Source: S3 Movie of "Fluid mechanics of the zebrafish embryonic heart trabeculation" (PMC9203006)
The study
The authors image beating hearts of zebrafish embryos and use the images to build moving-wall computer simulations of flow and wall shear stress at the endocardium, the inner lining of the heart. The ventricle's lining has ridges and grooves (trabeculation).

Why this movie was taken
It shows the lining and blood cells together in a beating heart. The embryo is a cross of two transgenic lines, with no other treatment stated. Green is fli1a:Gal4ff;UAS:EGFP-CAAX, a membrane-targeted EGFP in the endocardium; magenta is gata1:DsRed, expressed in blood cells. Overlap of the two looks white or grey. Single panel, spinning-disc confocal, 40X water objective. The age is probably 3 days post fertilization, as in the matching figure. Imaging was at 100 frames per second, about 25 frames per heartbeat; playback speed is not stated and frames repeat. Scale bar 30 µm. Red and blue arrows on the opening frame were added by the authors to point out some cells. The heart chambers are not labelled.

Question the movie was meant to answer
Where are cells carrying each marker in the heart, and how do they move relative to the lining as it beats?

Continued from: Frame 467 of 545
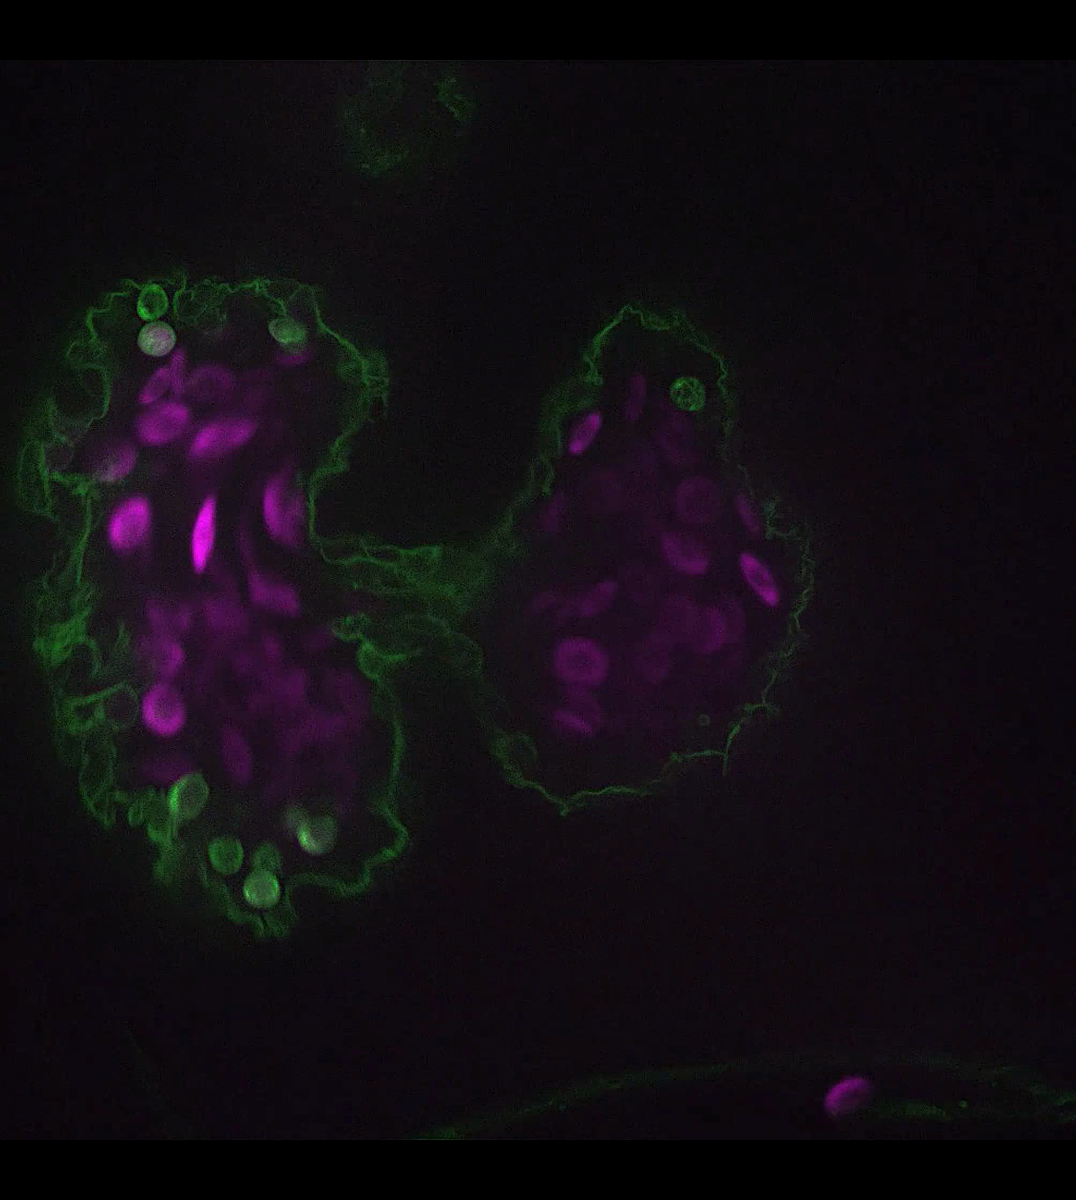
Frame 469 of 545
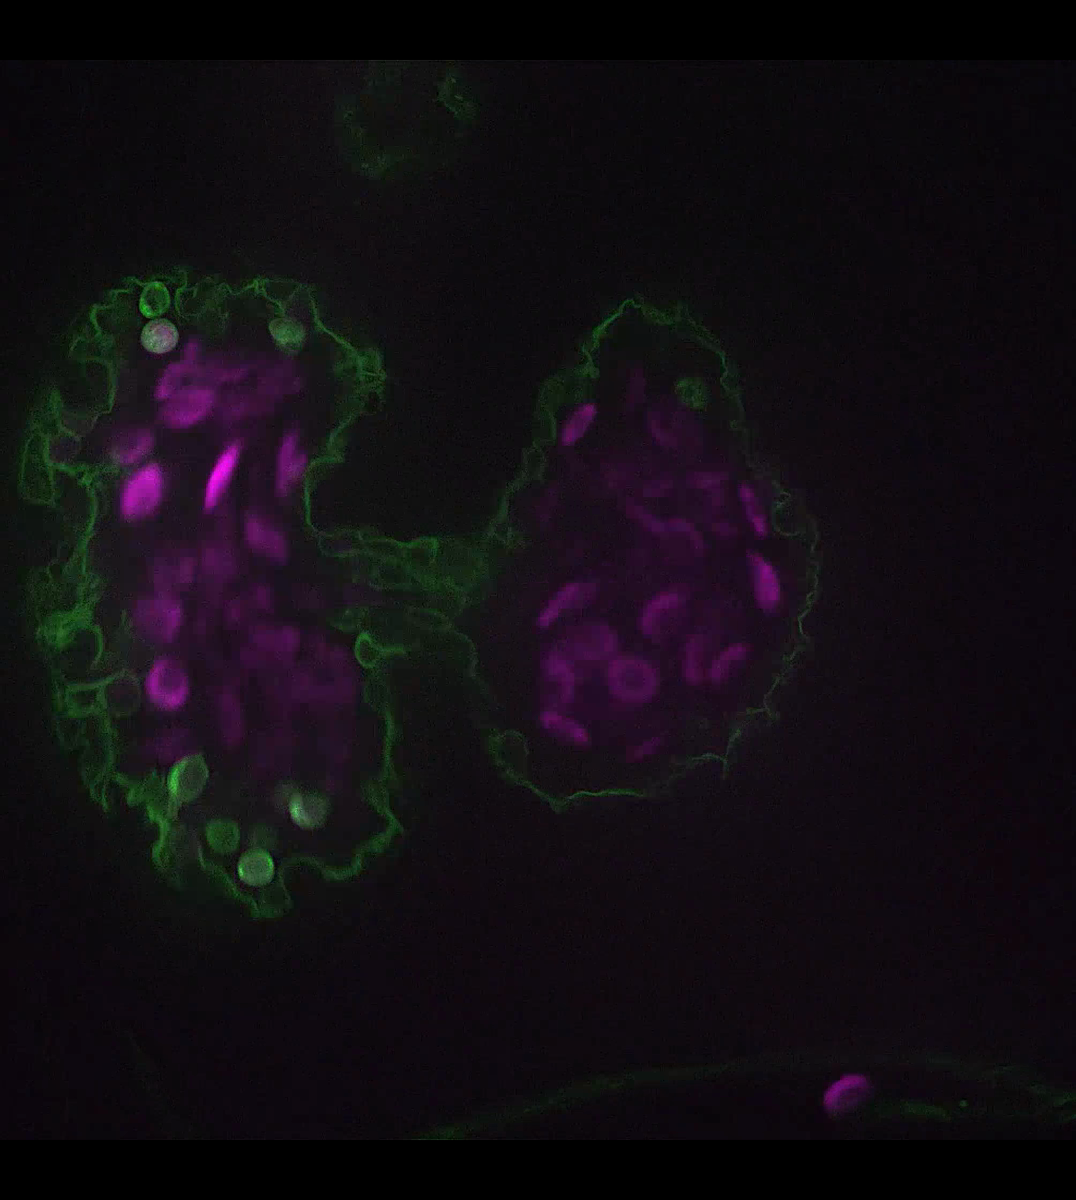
The ventricle is still ejecting toward its upper end, and this single image update, about 10 ms, shows how its flow is layered. Central erythrocytes rise most, the bright spindle-shaped one by most of its length, while those nearer the trabeculated wall rise roughly half as far. That fits drag slowing blood beside the endocardium, helped by the ridges, although the lower end wall is also rising and pushing blood ahead of it.

The upper double-labelled and EGFP cells stay almost still as erythrocytes crowd in just below them. This again supports retention, but they may lie in a sheltered pocket rather than be attached. The lower cluster rises about as far as its end wall with its arrangement nearly intact, so it may be tethered or simply pushed with slow blood.

The atrium widens slightly as its erythrocytes rearrange, and none is seen flowing back through the canal, where the leaflets have shifted. The atrial EGFP cell dims but barely moves, probably leaving focus; erythrocytes near the wall are also slow, so its attachment remains unresolved.

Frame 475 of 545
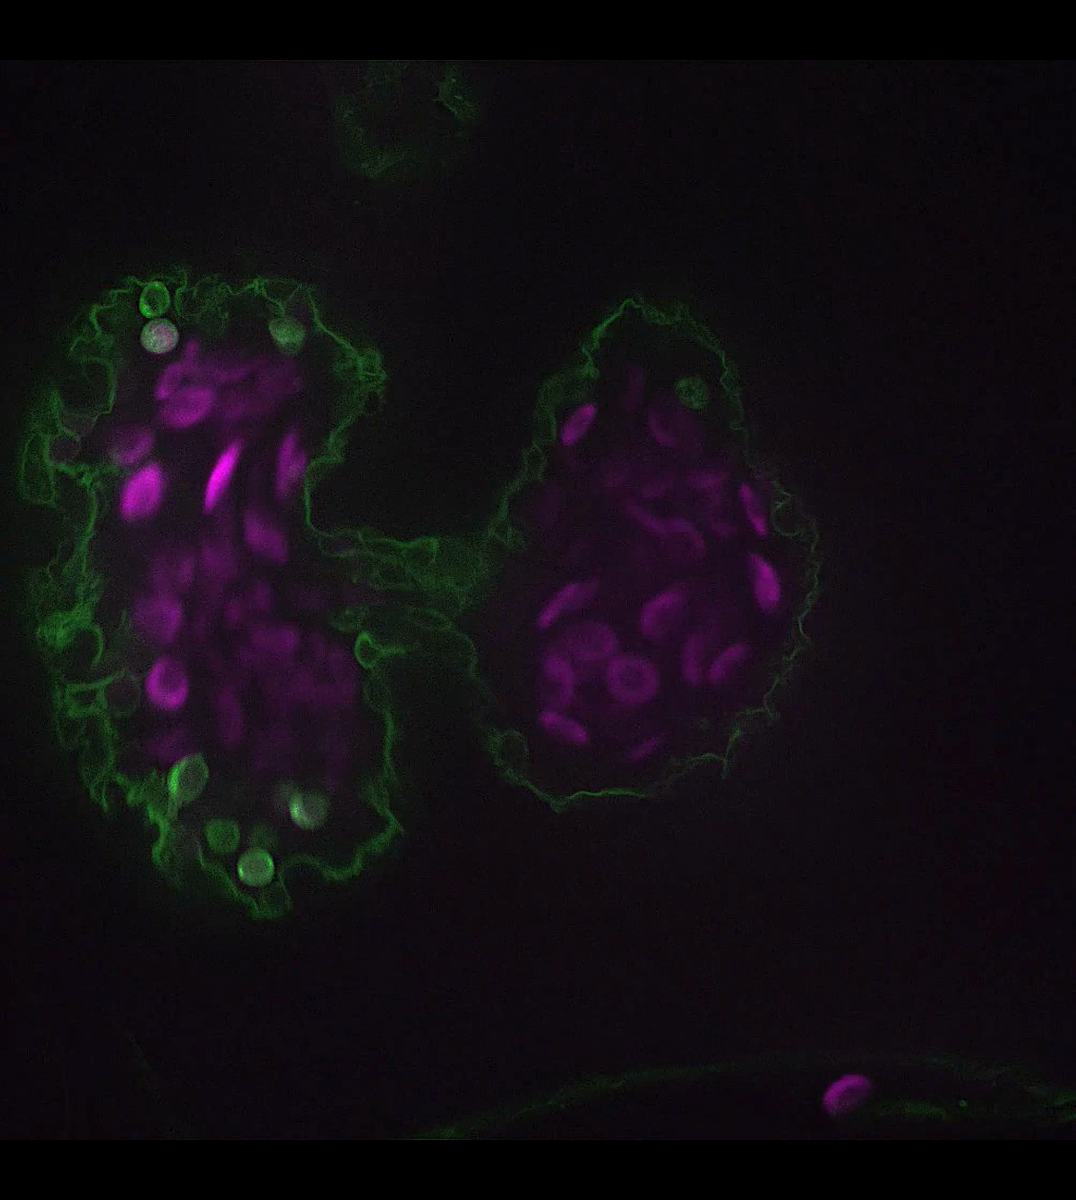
The heart has not advanced: this is still the same instant of ventricular ejection and atrial filling, with the fast central erythrocytes and the canal leaflets exactly where they were. It is another repeated image, so the unmoving double-labelled and EGFP-only cells add no evidence for retention, and the atrial EGFP cell's steadiness says nothing about attachment.

The repeated exposure does show a contrast in shape and position. Several central erythrocytes, including the spindle-shaped one, lie with their long axes roughly along the lumen. That fits flattened cells being oriented by shear, although some may simply be seen edge-on. The labelled cells at both ends of the ventricle are nearly all round and sit outside this central stream, close to the endocardium. They are probably rounder cells in sheltered, slow blood, either trapped or loosely attached, rather than ordinary flattened erythrocytes that happen to carry EGFP.

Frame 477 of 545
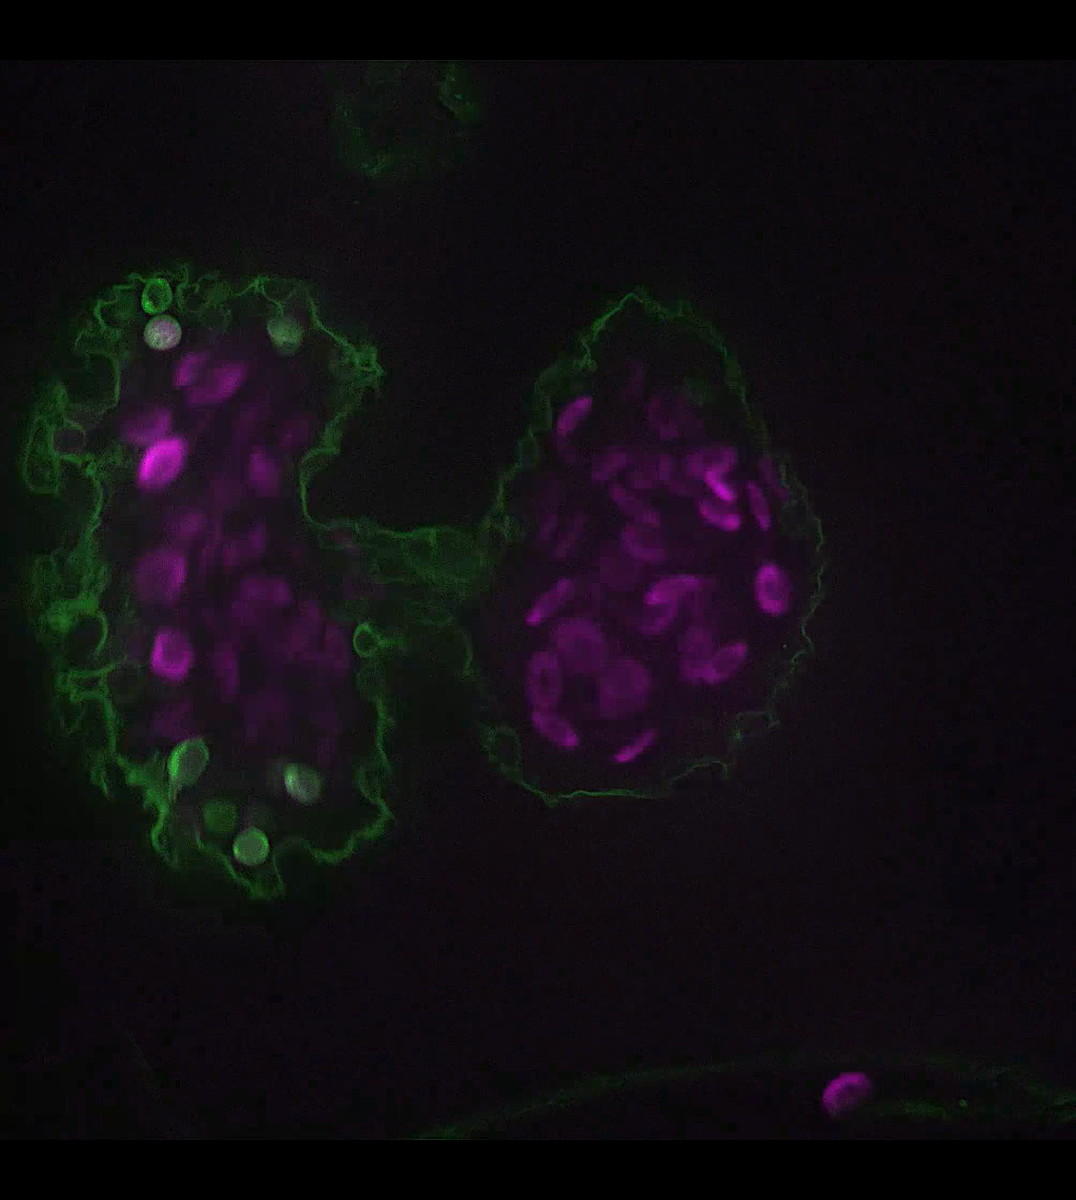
The ventricle is still ejecting, and its lumen now holds visibly less blood in this plane. Over about one image update the lower end wall rises by about 3 µm, erythrocytes beside the trabeculated wall rise about 5 µm, and the bright spindle-shaped cell has left its place in the central stream. It probably advanced out of the plane toward an outflow not seen here. The atrium widens slightly and brings more erythrocytes into view, while none is seen refluxing through the canal, whose leaflets have blurred out of focus.

The upper labelled cells barely move although erythrocytes stream toward and past them, again favouring retention. The lower cells now differ. One EGFP-rich cell tapers toward the lining and rises only as far as the end wall, which suggests a tether, though an adjacent endocardial fold could mimic one. The double-labelled cell farther into the lumen rises about 5 µm, as far as the wall-side erythrocytes and clearly farther than the wall, so it may be loosely held or carried by blood. The atrial EGFP cell has nearly vanished, probably by leaving focus.

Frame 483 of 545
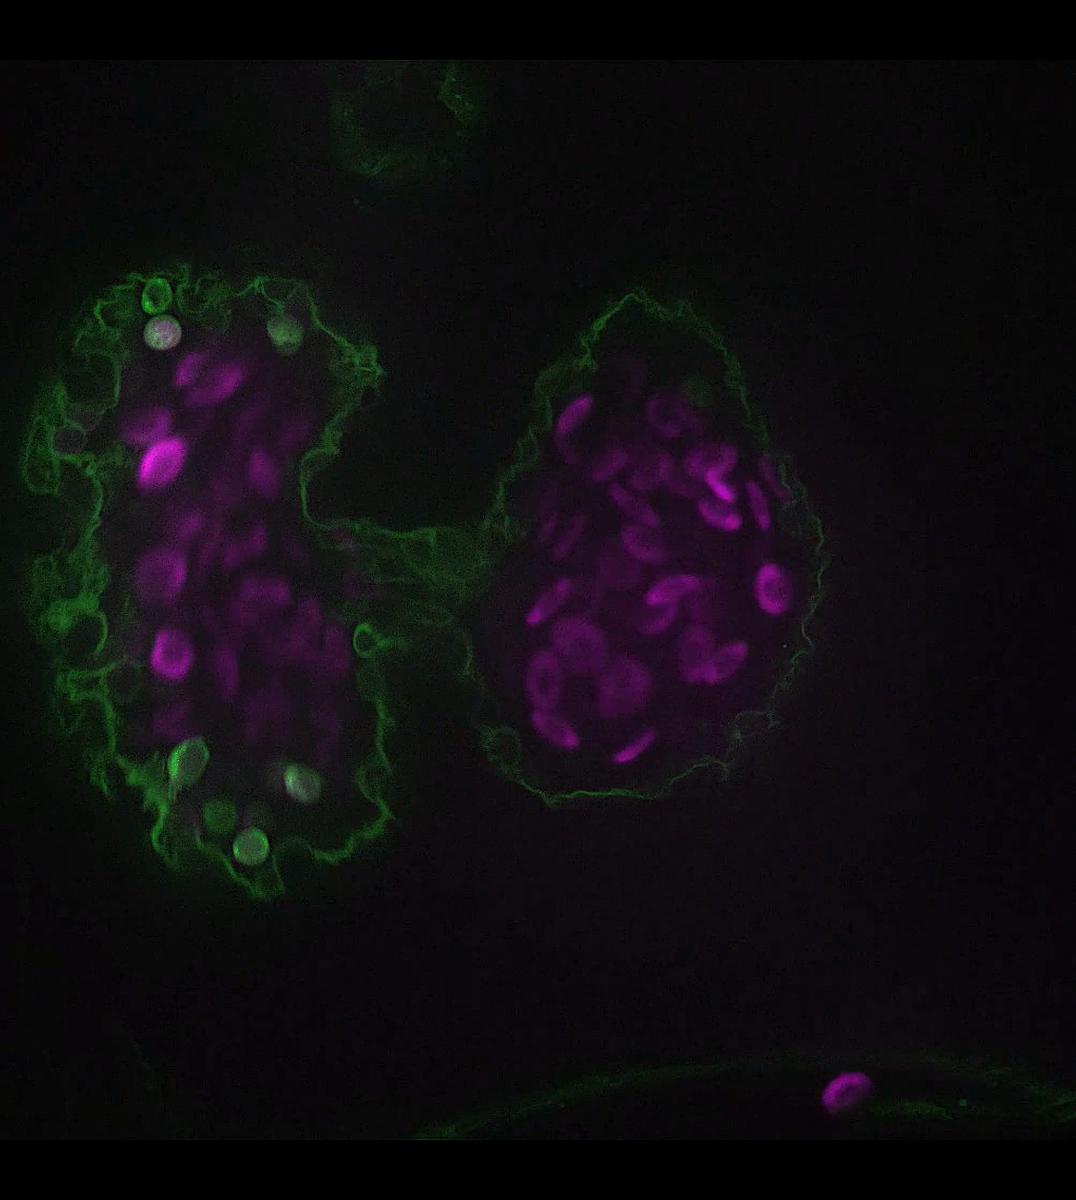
The heart has not advanced: this is the same instant of late ventricular ejection and atrial filling, with every erythrocyte, labelled cell and endocardial fold in place. The slightly crisper detail comes from the movie's encoding, so this hold adds no new evidence on attachment.

The held image does show how the ventricle's contents are sorted. The lumen beside the lower end wall is almost free of ordinary erythrocytes, yet four EGFP-positive cells, some with DsRed, remain there, and three more sit against the lining at the upper end. If ejection has swept the erythrocytes away from the lower wall, these cells were left behind selectively, which suits adhesion better than a passive pocket of slow blood that should trap both kinds. Only the tapered cell visibly meets the endocardium in this plane, however; any contacts of the others could lie above or below it. The atrial EGFP cell is still faintly present near the lining, consistent with defocus rather than departure.

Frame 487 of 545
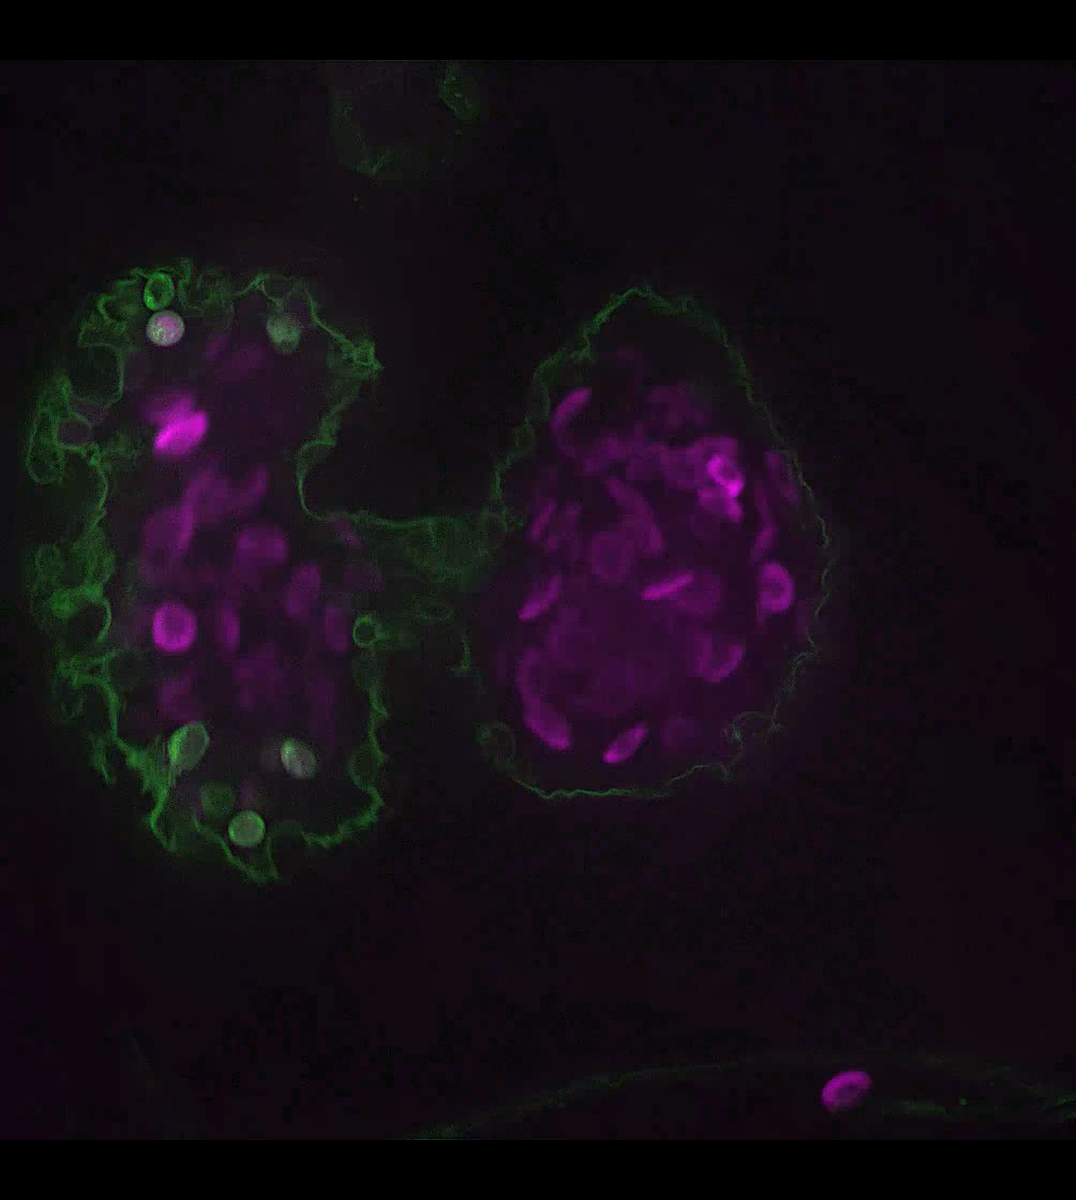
The ventricle is still ejecting toward its upper end. Its lower end wall rises another 3 µm over this single image update, while the sharp erythrocytes beside the trabeculated wall rise about half as far again. Two erythrocytes just below the upper labelled cells fade from view, probably carried out of the plane toward the outflow. The atrium widens only slightly, and its lower central erythrocytes lose their outlines while those at the wall stay distinct. Inflow may be stirring them there, although coarse encoding could contribute. No erythrocyte crosses the canal into the atrium.

The tapered cell and the round cell by the end wall rise as far as the lining, consistent with tethering, while the double-labelled cell farther into the lumen rises more, about as far as the wall-side erythrocytes. Yet the heart has now returned to the phase of the opening view, one beat later. All seven marked cells, including that one, lie within 1–2 µm of their first places, among differently arranged erythrocytes. It is therefore more likely on a slack tether than free.

The faint atrial EGFP blur also lies where the opening view showed one, so that cell too was probably held rather than circulating.

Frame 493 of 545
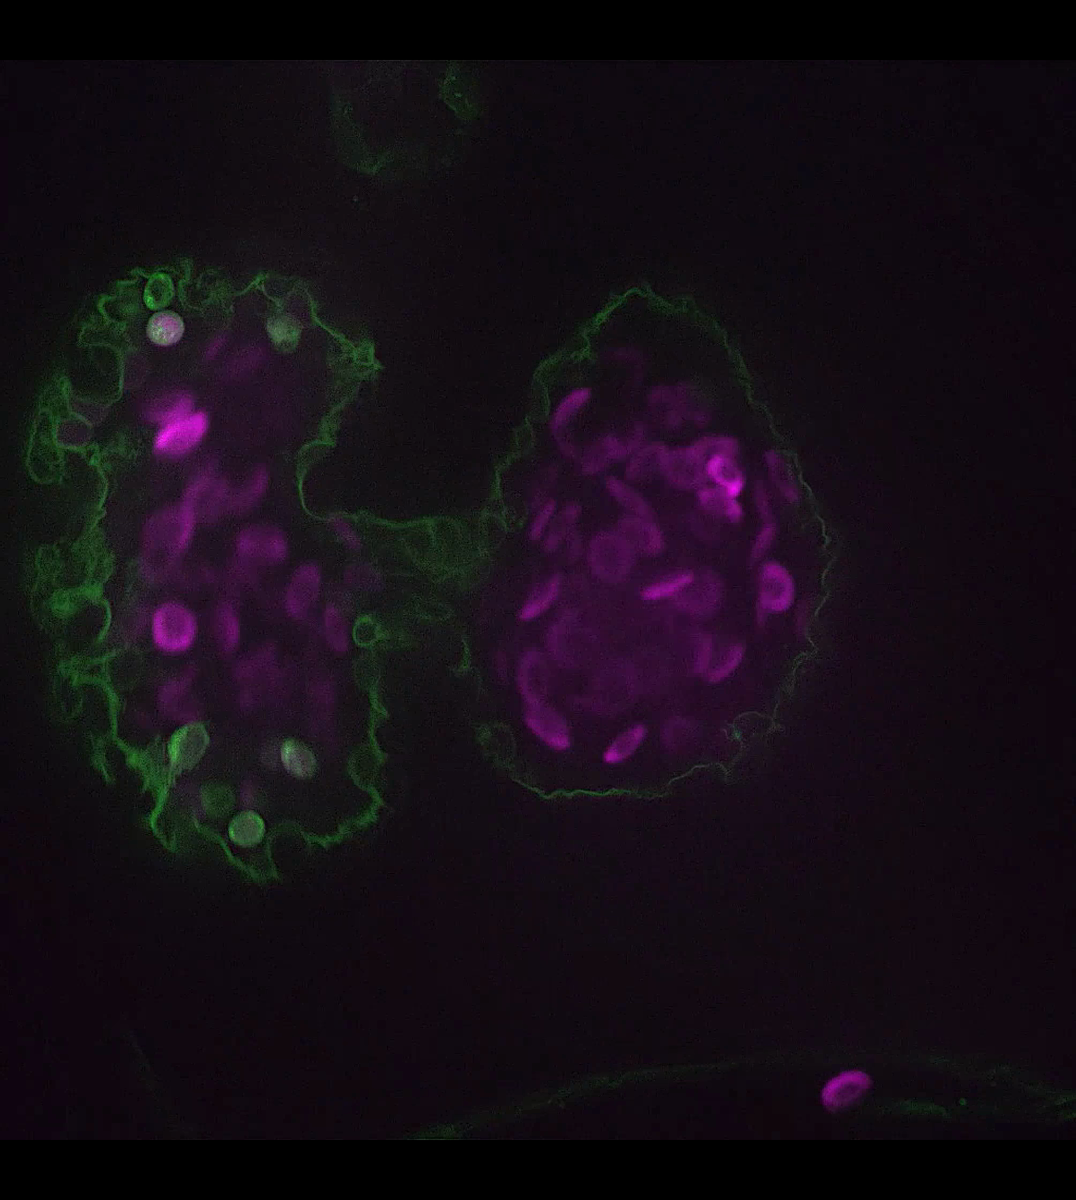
The heart has not advanced: this is the same instant of late ventricular ejection and atrial filling, with every erythrocyte, labelled cell and endocardial fold in place. The repeated image adds no evidence on whether the double-labelled and EGFP-only cells are attached.

The finer detail that returns during the hold sharpens the erythrocytes at the atrial wall, but the lower central atrium stays mostly hazy. Coarse encoding therefore explains only part of the lost outlines there, and blood moving within the exposure or lying outside the focal plane, as inflow could produce, remains likely. The dim DsRed shapes below the upper labelled cells also remain soft, consistent with erythrocytes lying outside the focal plane.

Weak DsRed lies within an EGFP-outlined recess of the trabeculated wall. No cell outline can be made out in it, so it may be a lodged blood cell or simply out-of-focus blood seen through a groove that opens to the lumen. If it is an ordinary blood cell, the grooves can shelter those too, which would weaken my argument that only adhesion explains selective retention.

